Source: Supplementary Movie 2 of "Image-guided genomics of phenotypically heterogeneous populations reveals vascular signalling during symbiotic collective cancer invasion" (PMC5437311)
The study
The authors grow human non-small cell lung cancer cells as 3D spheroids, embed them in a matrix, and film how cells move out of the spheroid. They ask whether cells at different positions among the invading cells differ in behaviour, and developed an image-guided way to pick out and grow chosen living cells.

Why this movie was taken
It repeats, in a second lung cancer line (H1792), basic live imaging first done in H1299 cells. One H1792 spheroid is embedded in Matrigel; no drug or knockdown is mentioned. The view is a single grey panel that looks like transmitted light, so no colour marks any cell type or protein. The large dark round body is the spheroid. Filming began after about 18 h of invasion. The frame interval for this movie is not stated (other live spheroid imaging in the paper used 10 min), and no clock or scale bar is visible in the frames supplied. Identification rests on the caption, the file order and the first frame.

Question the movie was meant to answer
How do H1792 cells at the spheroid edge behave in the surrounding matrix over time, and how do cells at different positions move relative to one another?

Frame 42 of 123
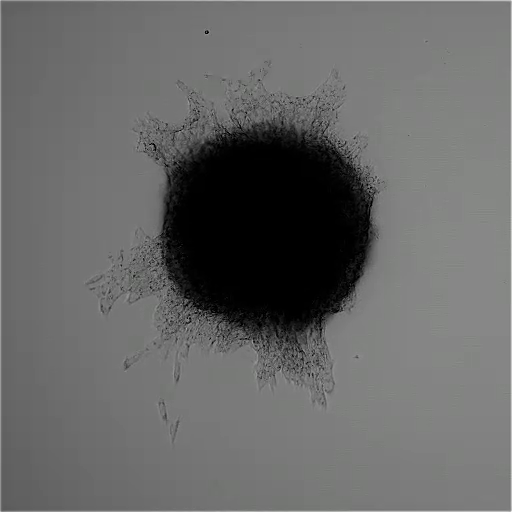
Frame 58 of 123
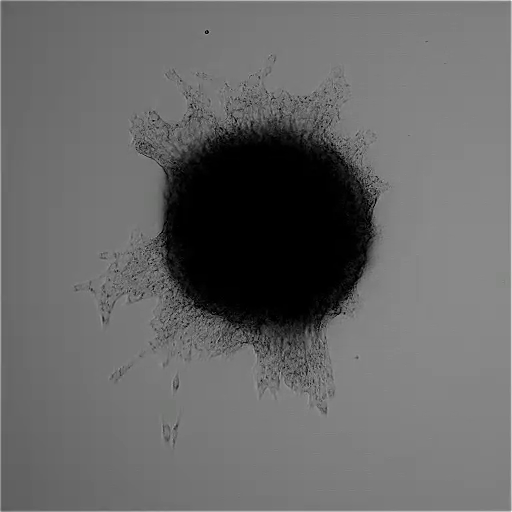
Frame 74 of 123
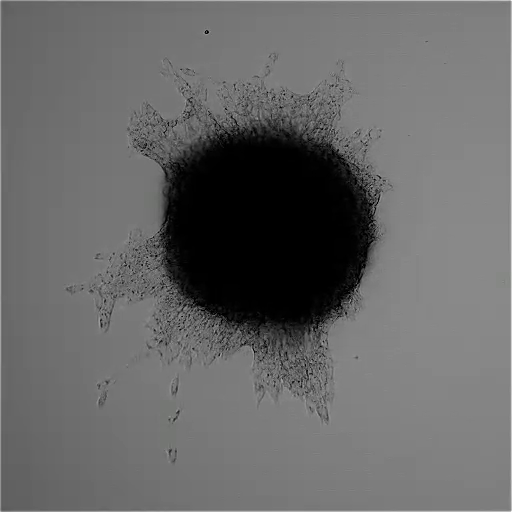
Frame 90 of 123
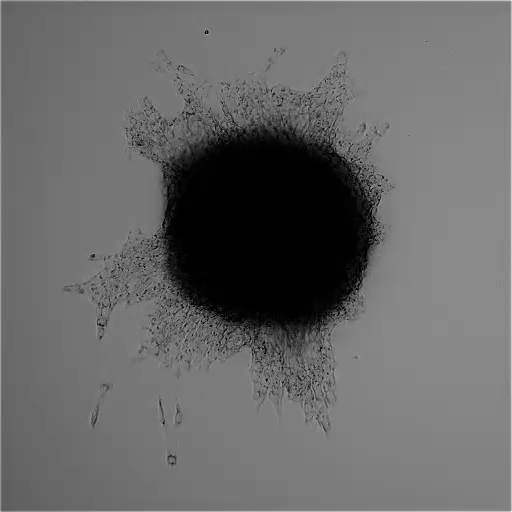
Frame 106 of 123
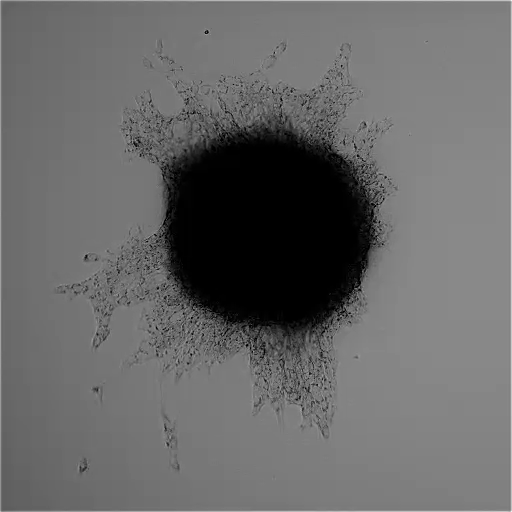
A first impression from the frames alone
Detached follower overtakes the leader, then the two part in opposite directions. Seen: two separate outlines lie side by side, then one moves outward past the other while the second moves back toward the spheroid along the old line, leaving a clear gap by frames 74-77. Known: contact can trigger repolarisation or Eph-driven repulsion in other cells. Inference: leading is not a fixed property of these cells once free, and contact may reset which way each one points. A cell sent backward down its own track is less expected than simple sideways avoidance.

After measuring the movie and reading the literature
Trailing lung cancer cell overtakes stalled front cell
In one pair of lung cancer cells that had left a tumour ball, the rear cell slipped past the stalled front cell, which then backed toward the ball; whether touching caused the retreat could not be tested, and the cells later regrouped.

The cause of the retreat could not be tested: there is no labelling, no perturbation, and one event. The event itself is real, in 1 of 2 detached pairs in this movie. A slender strand of H1792 cells sheds a front cell (A), then a second (B). A moves outward until about frame 21, rounds up, turns and then barely moves for some forty frames, one end pointing back at the spheroid. B keeps coming. It reaches A's flank near frame 51, lies beside it as a separate outline, and draws level at about frame 61. Between frames 64 and 74 B slips outward past A's tip, while A goes 19 pixels back toward the spheroid between 68 and 74. Fixed specks hold still, so this is not drift. Identity is good but not perfect: one protrusion at 67-70 could belong to either cell. B is still in front at the last frame.

For this pair, leading was not fixed. That contact reset direction does not follow. A had stalled long before B arrived, the cells lay together for about twenty frames, and by 98-104 A, B and a third cell had regrouped. A's later turns came close to that third cell, so they are not a lone-cell control. The lone-cell evidence is mixed: one detached H1299 cell in Movie 1 returned to its spheroid and Figure 1g shows three of three plotted leaders going out and back, but the one lone travelling cell in this movie ran outward without reversing. A's fastest retreat also coincides with B's passage, and the second pair here separated after lying together. Contact repulsion therefore stays possible.

In Movie 1, 1 of 3 detached pairs probably swaps order and later parts (identity by shape alone); the other two stay together.

The source paper already says that detached leaders try to return to the chain and reports leader switching in about 30% of H1299 cases. It does not describe this pair, and its Discussion says followers are not seen taking the leader position; these cells are off the chain, so the conflict is small. Elsewhere, walk-past and reversal are named collision outcomes, Eph-driven repulsion affects prostate cancer spheroid invasion, and leader replacement is reported in 3D strands.

Judgement: observation confirmed, order exchange supported for this pair, contact causation untested, overall a new example of known behaviour. The useful test would count reversals per hour in lone and paired detached cells with labelled nuclei.

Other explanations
1. Contact-triggered repolarisation (CIL/Eph-like), ~28%. For: timing of the retreat with B's passage; divergent movement; the second pair here also separated after lying together (59-89), its front cell running outward while the rear one stayed put; parting in 1 Movie 1 pair; the lone outward cell that did not reverse. Against: A had already stalled with a process facing the spheroid; ~20 frames side by side first (about 3 h only if the interval is 10 min, not stated for this movie); later regrouping; 2 of 3 Movie 1 pairs stay together. No marker.
2. Attraction of A to the chain or cell C (the authors' reading of detached leaders): included in the best explanation, not separable. For: A retreats to beside C at 76-80. Against: A turns away at 82-84.
3. Mistaken identity at 66-71, ~7%. For: unlabelled, low resolution, ambiguous protrusion. Against: separate outlines in consecutive frames.
4. Passing at different depths with no real contact, ~8%. Single plane, untestable.
5. Drift, splice or codec artefact, <2%.

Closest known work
Nearest: PMC5437311 (source, opened): detached leaders returning and ~30% leader switching in H1299. Left as new: one H1792 pair in which a follower passes an already detached leader.
PMC5161303 (opened): model of collisions on lines, listing reversal, sticking, walk-past and chaining; walk-past 1.6% in neural crest; modelled walk-past squeezes past and separates with fronts opposed. Same geometry; differs in 1D head-on collisions and cell type.
PMC4058079 (opened): EphA-Vav2-RhoA repulsion in prostate cancer cells; EphA2/A4 knockdown reduces 3D spheroid invasion; candidate mechanism, untested here.
PMC11348062 (opened): states that energy-depleted leaders are replaced by more energetic ones in 3D collective invasion. Same: a leader replaced; differs: within strands in collagen.
PMC11476628 (opened, review): relay-like leader-follower swapping, and cell-cycle-linked retreat of leaders.
PMC3773336 and PMC9343607 (abstracts only).

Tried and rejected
First speck check used wrong coordinates and was discarded, repeated in a check. First segmentation printed nothing, replaced by checks. One threshold cannot split A and B at 51-70, so a warm-started two-component fit plus frame-by-frame viewing was used; it cannot prove identity. Edge gaps before frame 32 are unreliable because of compression blocks. Division of the rounded A at frame 21 was rejected: no second daughter appears. The claim that lone cells commonly reverse was narrowed: 1 lone H1299 cell did, the lone travelling H1792 cell did not. Searches for pairwise cancer-cell sliding mostly returned off-topic papers.

